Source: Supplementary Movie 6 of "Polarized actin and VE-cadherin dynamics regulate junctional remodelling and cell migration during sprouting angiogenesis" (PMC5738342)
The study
The authors examine how endothelial cells control their shape, cell-cell junctions and movement during blood vessel growth, using cultured human umbilical vein endothelial cells (HUVECs) and rodent retinas. VEGF is a growth factor that acts on endothelial cells; VEGFR2 is one of its receptors and neuropilin-1 (Nrp1) is a co-activator of VEGFR2 signalling.

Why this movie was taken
To compare the response to VEGF after lowering each of these proteins. HUVEC cultures were transfected with siRNA and then exposed to VEGF (50 ng/ml in the matching figure); filming was done after VEGF was added. Three panels side by side: left, siRNA against VEGFR2; middle, siRNA against Nrp1; right, non-targeting siRNA (siNt, control). All three received VEGF. Phase contrast, no fluorescent marker, so cell outlines and bright edges are optical contrast only. The printed clock (hh:mm) runs from 00:00 to 22:30, and the picture is faded dark at the end. Scale bar 50 µm in each panel.

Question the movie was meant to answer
Do the shape, arrangement and movement of the cells over time after VEGF differ between the three siRNA conditions, and if so, how?

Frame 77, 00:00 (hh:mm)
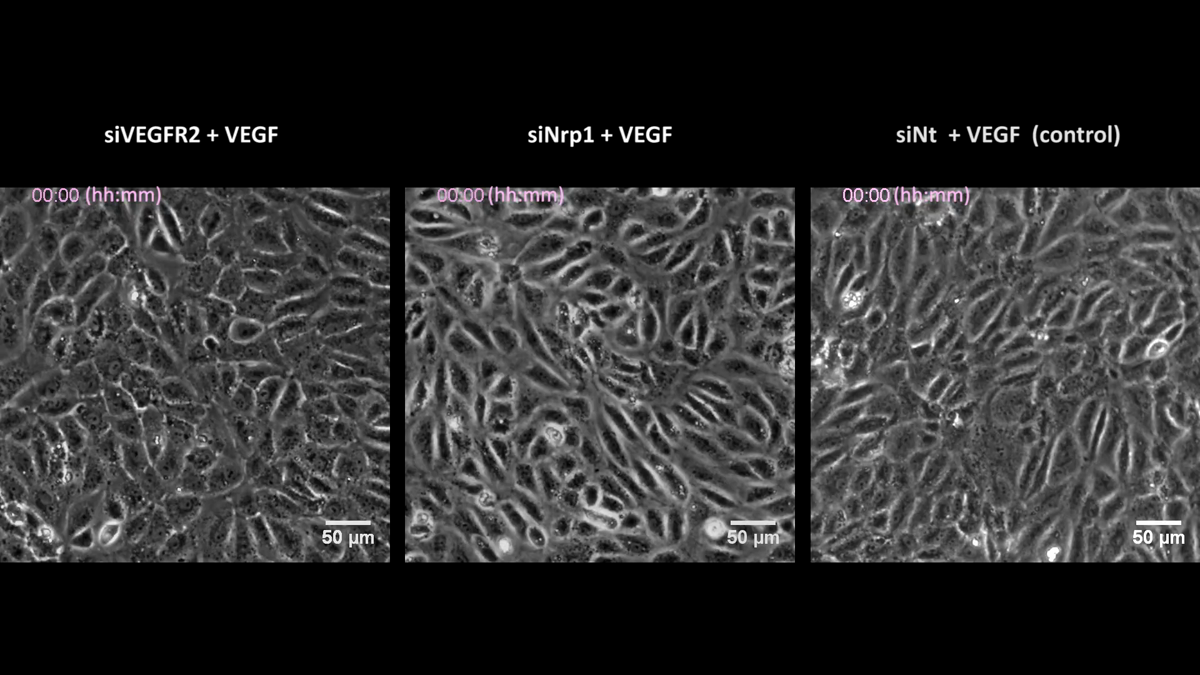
Each panel holds a monolayer of human umbilical vein endothelial cells, the cells that line vessels. VE-cadherin joins neighbours at their junctions and is anchored to cortical actin, so the sheet holds together while its cells can still change shape and slide past one another. In other endothelial work, VEGF binding activates VEGFR2, with Nrp1 strengthening the signal. Downstream kinases and Rho-family GTPases then remodel actin and loosen junctions, allowing cells to elongate and migrate without the sheet breaking up, as a sprouting vessel requires. Lowering VEGFR2 should remove most of this input, whereas lowering Nrp1 may only weaken it; the control keeps both.

At the start of filming all three cultures are essentially confluent, with cells closely apposed and no large gaps, so any movement will have to come from neighbours exchanging places. The VEGFR2-depleted cells are mostly polygonal to short oval and point in no common direction. Nrp1-depleted cells include many plump spindles, locally aligned in curving groups, and control cells are oval to spindle-shaped in patches that already lean toward one oblique axis. The starting cultures therefore differ in order as well as shape, perhaps from knockdown, local density or early VEGF action, and any later axis has to be judged against this bias. The few bright, rounded cells could be dividing or dying. One frame cannot show motility, so change over time is the real test.

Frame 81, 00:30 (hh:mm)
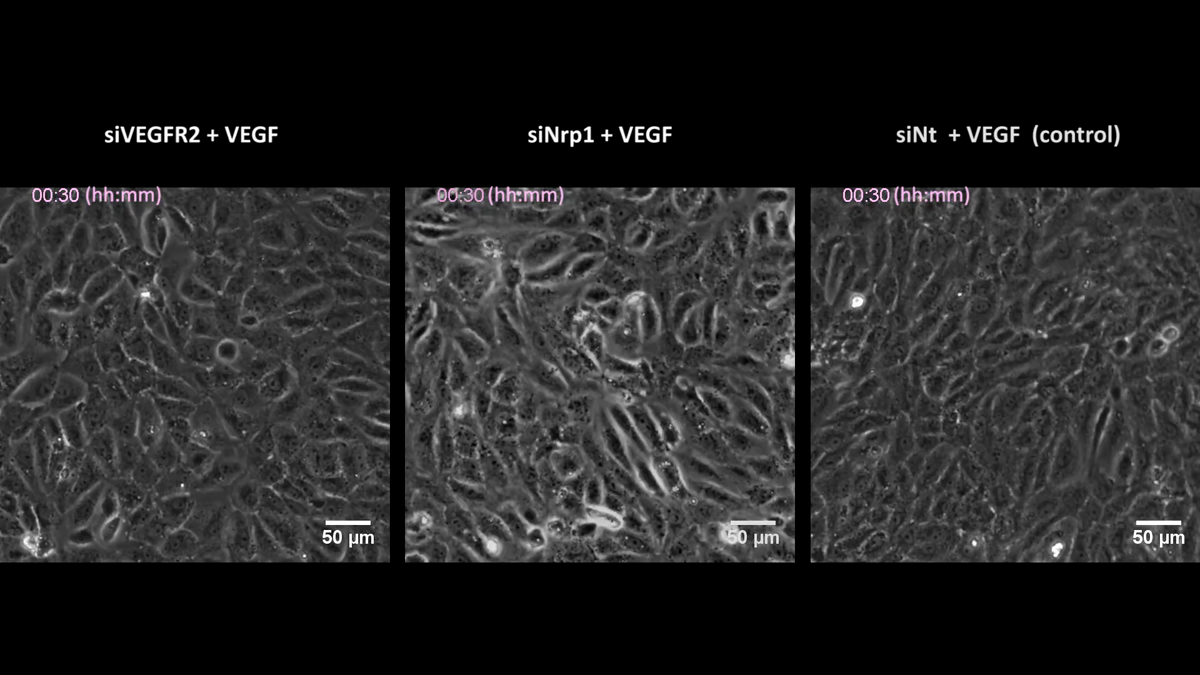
Over the first half hour some cells flatten and spread in place, but how much differs less clearly between cultures than it looks. The control and VEGFR2-depleted panels darken abruptly and as a whole between 00:00 and 00:30, so much of their fading halos is a brightness step. What remains is real-looking: Nrp1-depleted cells in several patches go from thick spindles to thin cells with visible granules, while the diagonal group stays thick; VEGFR2-depleted cells also lose edge contrast relative to background; and control cells show nucleoli more sharply, which thinning or a focus shift could each explain.

Because flattening also occurs with VEGFR2 lowered, it is probably not purely a VEGF response. Recovery from cooling or medium change, with actomyosin tension relaxing, could explain it, so the plump starting shapes may partly reflect handling. No ranking between conditions is safe here.

In the control, a rounded cell is followed by two touching round bodies, which could be daughters of a division or two overlapping rounded cells; half an hour cannot separate these. A blebbed control cell shrinks into a compact bright body, suggesting apoptosis. A VEGFR2-depleted cell that was already oval rounds up. All three sheets stay closed, and large-scale rearrangement is not yet evident.

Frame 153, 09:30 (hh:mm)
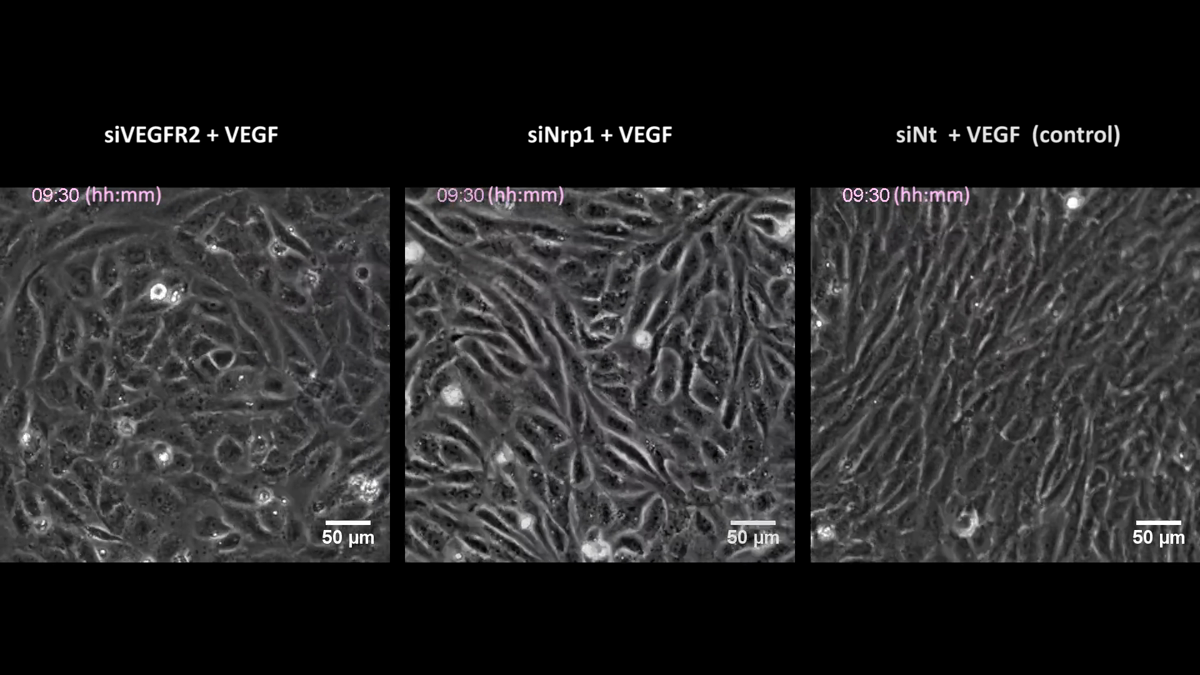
With VEGFR2 and Nrp1 both intact, the control cells turn into long, slender spindles and strengthen the oblique axis they already leaned toward. Little changes until about 03:00; elongation and alignment then rise together from about 03:30–04:30, and by 08:00–09:00 most of the field shares the axis. The sheet stays closed, so junctions must be remodelled as cells lengthen and slide. A delay of hours suggests slow remodelling of junctions and cytoskeleton rather than the first minutes of receptor signalling. VEGFR2 signalling to Rho GTPases and actin is a likely driver, with neighbours orienting one another.

Nrp1-depleted cells also elongate, mostly by about 05:00, but into broader spindles in streams that run in different directions and meet at angles. Their local order rises while order across the field does not. Residual VEGFR2 signalling could support this, so Nrp1 loss appears to weaken the response rather than abolish it.

VEGFR2-depleted cells stay mostly short or polygonal, with mixed orientations. They are not immobile: they shift about 10 µm per hour against their surroundings, compared with about 7–8 in Nrp1-depleted cells and 6 in the control. Bright round cells increase to about eleven around 04:00, and several later look ragged and granular, suggesting death, perhaps from lost VEGFR2 survival signalling.

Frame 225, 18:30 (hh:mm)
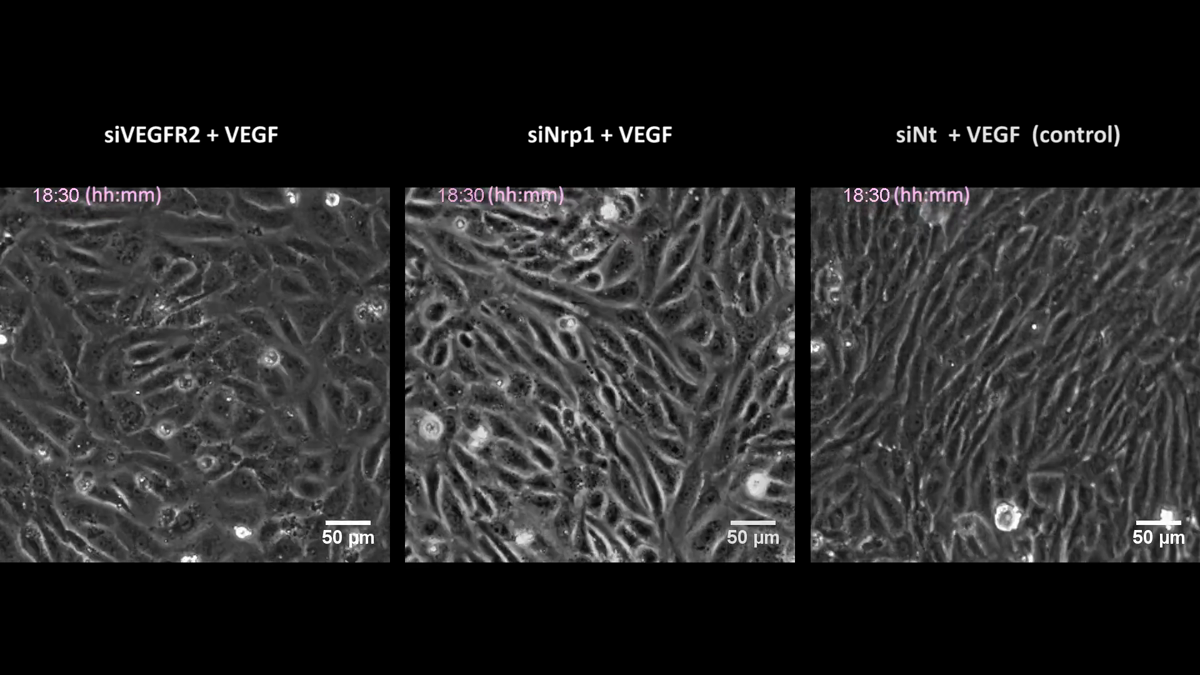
The control cells lengthen a little further until about 12:00, then mainly maintain that state: they remain slender and closely packed, and most share a steep to oblique axis throughout these nine hours. The axis turns by only a few degrees, and by 18:30 it fans out near the lower edge, where some cells are broader. The sheet is therefore still remodelling, probably through continued actin and junction turnover, with neighbours keeping one another aligned.

Nrp1-depleted cells keep their streams, but the boundaries between them move, and many cells are plumper by 18:30, especially at the margins. Motility and local alignment thus persist without field-wide order, consistent with weakened VEGFR2 signalling, although VEGF depletion or crowding could also shorten cells.

VEGFR2-depleted cells still exchange neighbours, and still shift further per hour than cells in the other two cultures, yet most stay broad or polygonal. A few align locally without spreading that order, so movement alone does not produce the control pattern. Several granular round cells persist from 17:00 to 18:30, favouring death over brief mitotic rounding, but rounded cells appear in every condition.

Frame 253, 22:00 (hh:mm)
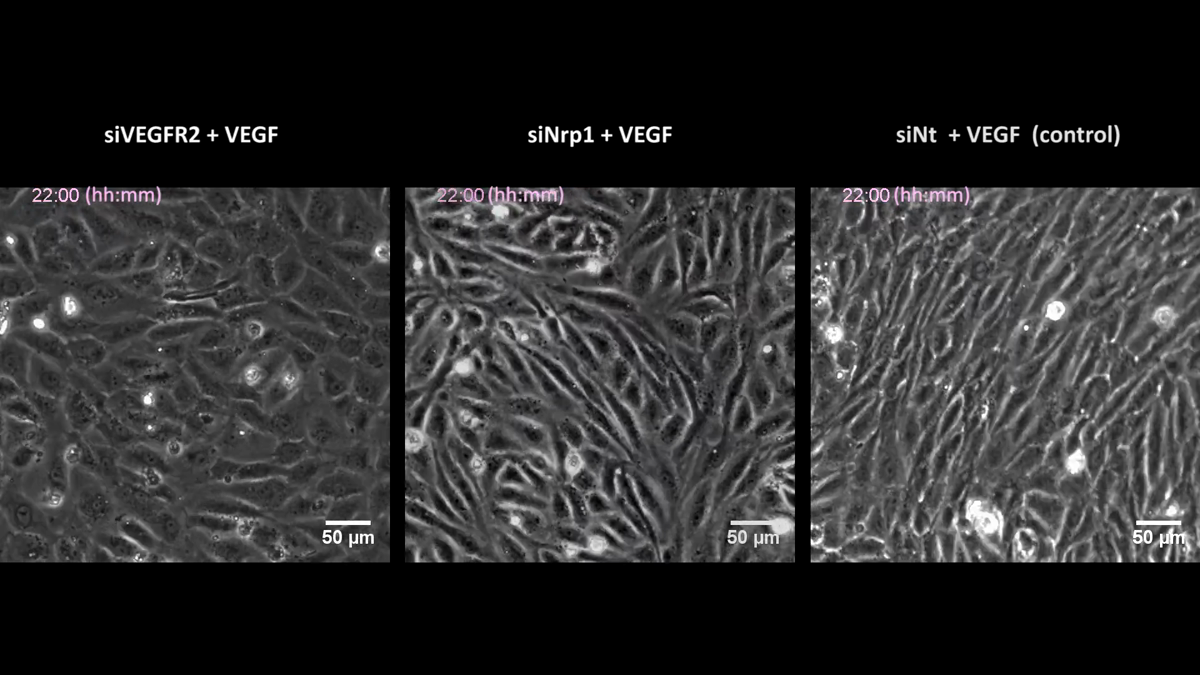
VEGFR2-depleted cells begin to share a loose direction during these hours. Their orientations had been almost random, but between 18:30 and 22:00 more of them stretch along one axis, and order across the field rises from about 0.1 to about 0.2 on a scale where the control sits near 0.45. Most remain broader and less elongated than control cells, so slow alignment is possible with VEGFR2 lowered. Returning receptor, another VEGF receptor, or crowding and neighbour contact could each be the cause.

Control cells hold their slender, closely packed form along a shared steep-to-oblique axis, with the fan near the lower edge still present. Because the order persists while individual cells shift, it is probably maintained by continued actin and junction turnover. Their brighter edges at 22:00 appear abruptly across the whole panel, so they reflect exposure rather than a change in cell shape.

Nrp1-depleted cells lengthen again within the diagonal stream, which still meets other streams at angles. The plumpness noted at 18:30 was therefore at least partly reversible, which weakens VEGF exhaustion as its explanation.

Cell loss is not confined to knockdown: a rounded, lobed control cell collapses into a ragged cluster by 20:00, and another, ragged at 21:00, is compact by 21:30, suggesting apoptosis. A VEGFR2-depleted cell also becomes ragged around 20:00. Nearby cells keep the sheets largely closed.

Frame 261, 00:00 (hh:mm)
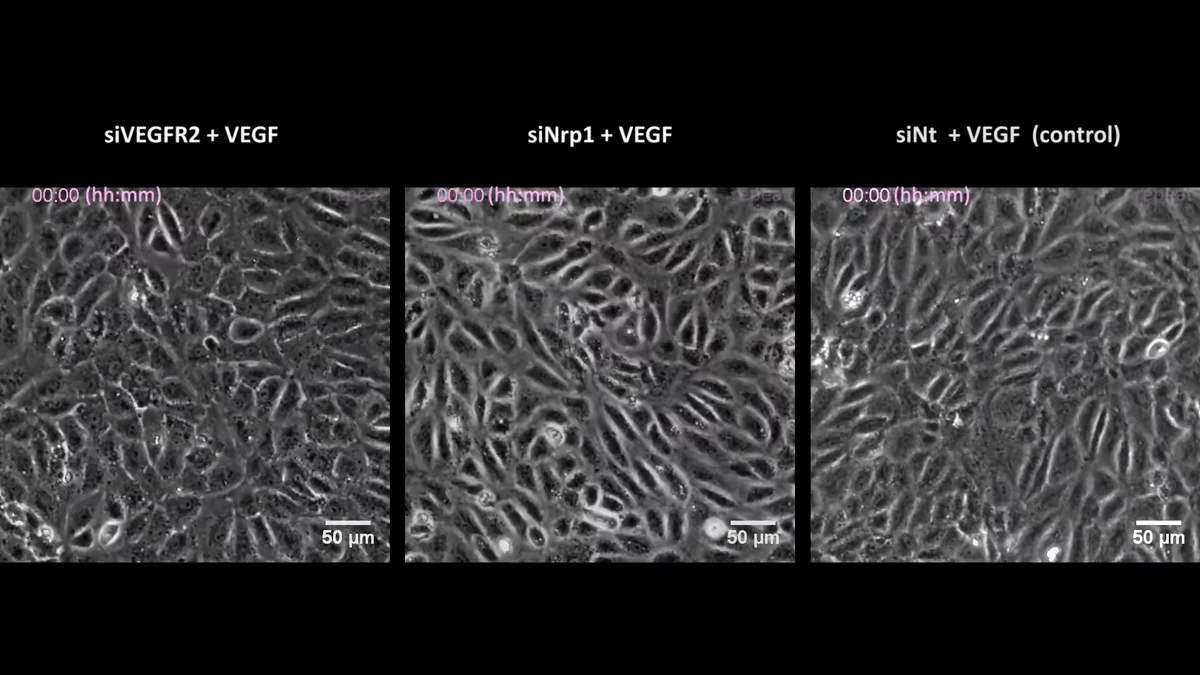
The cultures have not reverted to their starting shapes: after 22:30 the movie replays from 00:00, so this jump is not a biological event. In the last real half hour, control cells keep their shared axis and Nrp1-depleted cells keep streams that meet at angles. VEGFR2-depleted cells stay broader, with the loose common direction they gained late.

Seeing the start again makes the net change clear. Control cells went from plump ovals and spindles in patches to slender cells in nearly field-wide order. The control's final axis, like the Nrp1-depleted diagonal stream, lies within about ten degrees of a direction already favoured at 00:00, so both cultures partly extended existing order. Only in the control did that order spread across most of the field. VEGFR2-depleted cells started with almost no common direction and gained some. The brightness of their panel steps up again at 22:30, so edge brightness cannot show whether they ended thinner than they began.

This fits VEGFR2 being needed for normal elongation and Nrp1 strengthening its signal. With one field per condition, unequal starting order and no VEGF-free culture here, VEGF dependence remains an inference.

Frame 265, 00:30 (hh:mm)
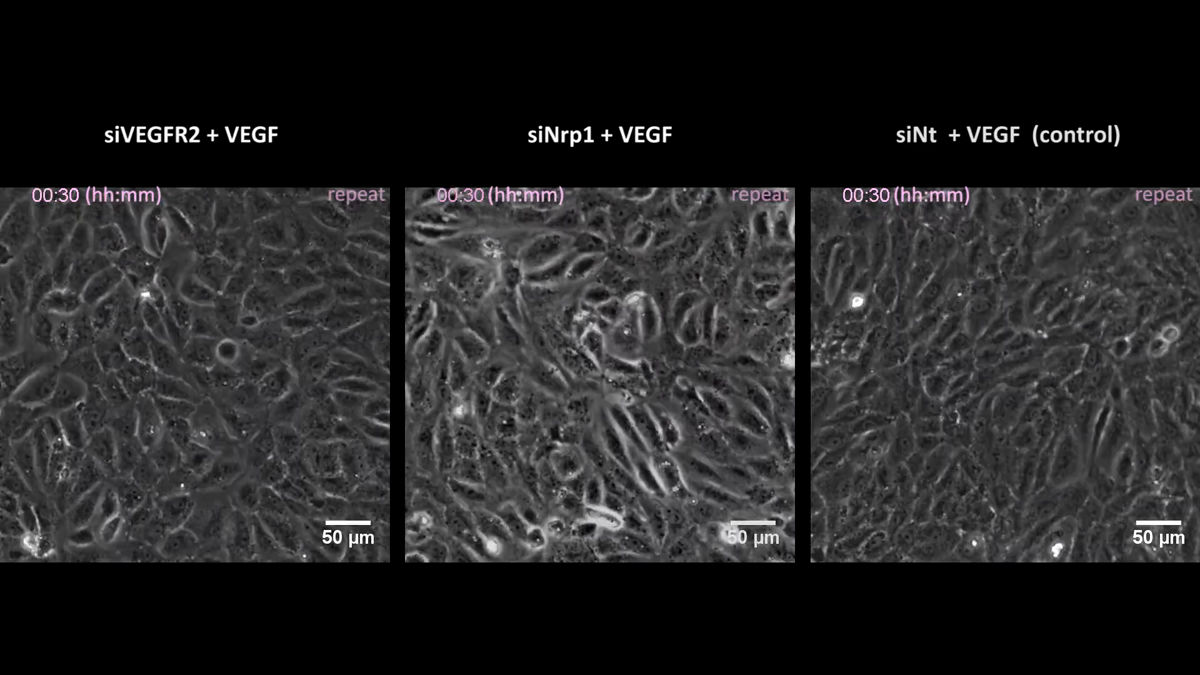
This is the replayed first half hour, so it shows no new time point or independent repeat. Some flattening occurs under all three conditions, before the slower elongation, so the two are probably separate processes. The control and VEGFR2-depleted panels also darken as a whole between 00:00 and 00:30, so fading edges overstate thinning there, while the patches of Nrp1-depleted cells that flatten do so with a smaller change in brightness. By 00:30 the control cells still lack the strong field-wide order seen later, though they already lean toward the same axis, which makes 00:30 a fairer baseline than 00:00 for judging elongation. The Nrp1-depleted diagonal group persists through the flattening, supporting the idea that its later stream extended existing order.

The two touching round bodies in the control reappear. The first run showed a single large oval outline there from 01:30 and no two cells settling into the sheet, so division is uncertain. The VEGFR2-depleted cell that rounds up by 00:30 was later oval again and stayed single for hours, so it was not entering mitosis.

A blebbed, bubbly control cell shrinks into a compact bright body, suggesting apoptosis. Some death therefore occurs from the start even with both proteins intact, perhaps from transfection or handling stress.

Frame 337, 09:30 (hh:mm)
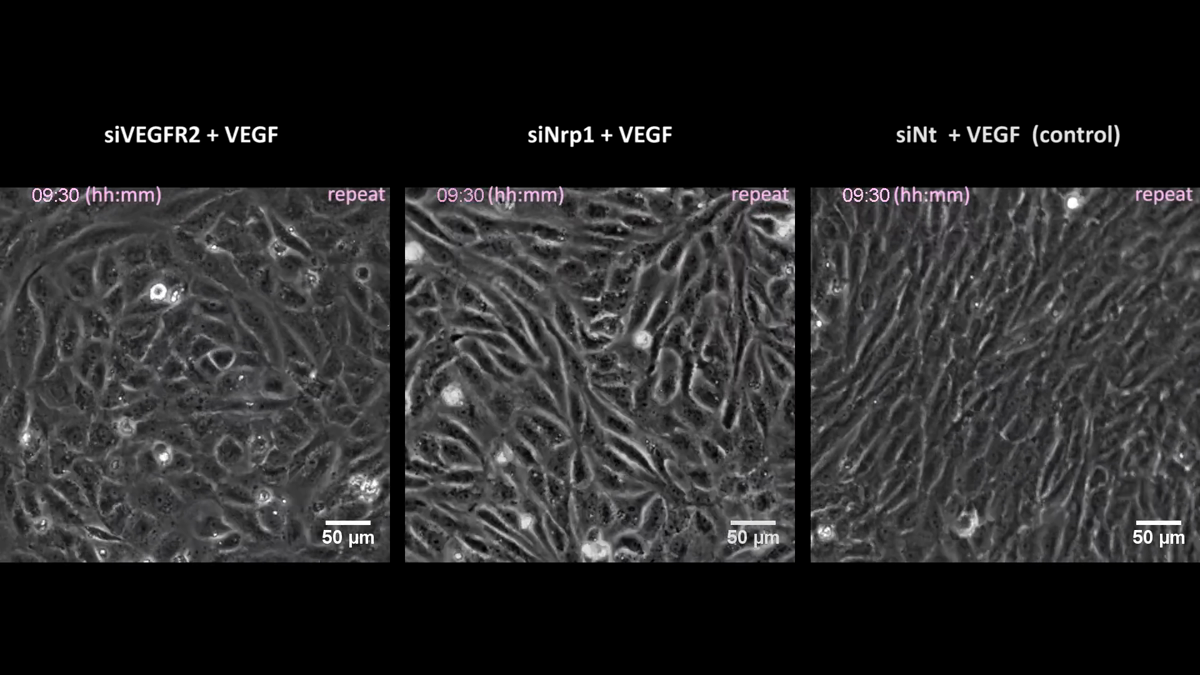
This replay covers the main response again and is not an independent repeat. It shows that in the control elongation and alignment cannot be separated in time: both stay near their starting level until about 03:00, rise together from about 03:30–04:30, and are still rising at 06:30, with alignment levelling off by 08:00–09:00. The cells already leaned toward this axis, so lengthening probably amplified a small existing bias, with actin- and junction-driven shape change and neighbour contact reinforcing each other.

Nrp1-depleted cells also align outside the original diagonal group, including an initially mixed region that joins a long stream by 08:00–09:30. They therefore build new local order as well as extending what existed, without raising order across the field.

VEGFR2-depleted cells round up in a wave peaking at 03:30–05:00. Several stay in place, then turn ragged and granular by 06:30–08:00, favouring apoptosis over mitosis, perhaps from lost survival signalling or knockdown toxicity. Survivors keep the sheet largely closed; a few stretch into curved bands around polygonal neighbours, so some elongation remains possible.

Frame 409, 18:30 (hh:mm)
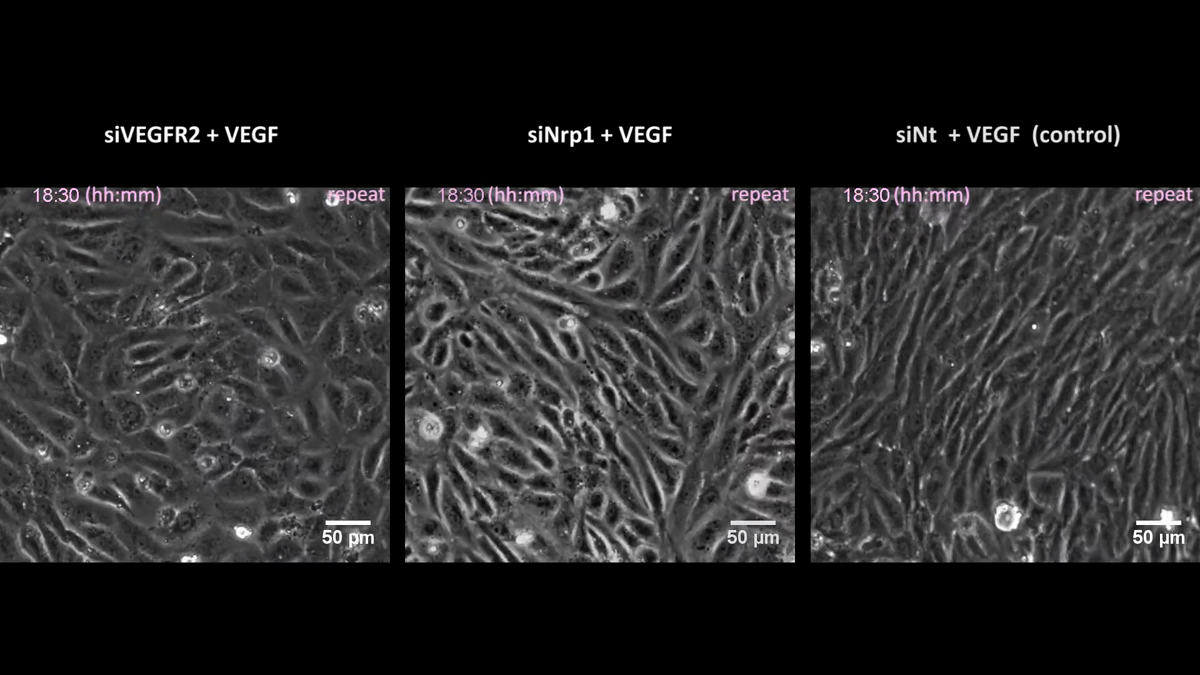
This replay covers hours already described, so it is not an independent repeat, but it shows where alignment fails to spread. VEGFR2-depleted cells keep exchanging neighbours: the curved bands around polygonal cells at 09:30 have broken up by 18:30. Small groups briefly converge on shared points around 11:00 and 14:00, and a narrow, bright-edged cell at 15:30 is no longer distinct by 17:00. Local contraction and junction turnover probably continue, perhaps closing sites of cell loss, without lasting elongation.

Nrp1-depleted streams shift and merge but still meet at angles. Control cells hold a common axis, although some are broader by 18:30, so the late broadening is not unique to Nrp1 loss.

Two bright, rounded Nrp1-depleted cells persist from about 14:00 to 18:30 while neighbours rearrange, too long for ordinary mitosis; they are probably dying or loosely attached. I would therefore be more cautious about attributing persistent rounding specifically to lost VEGFR2 survival signalling.

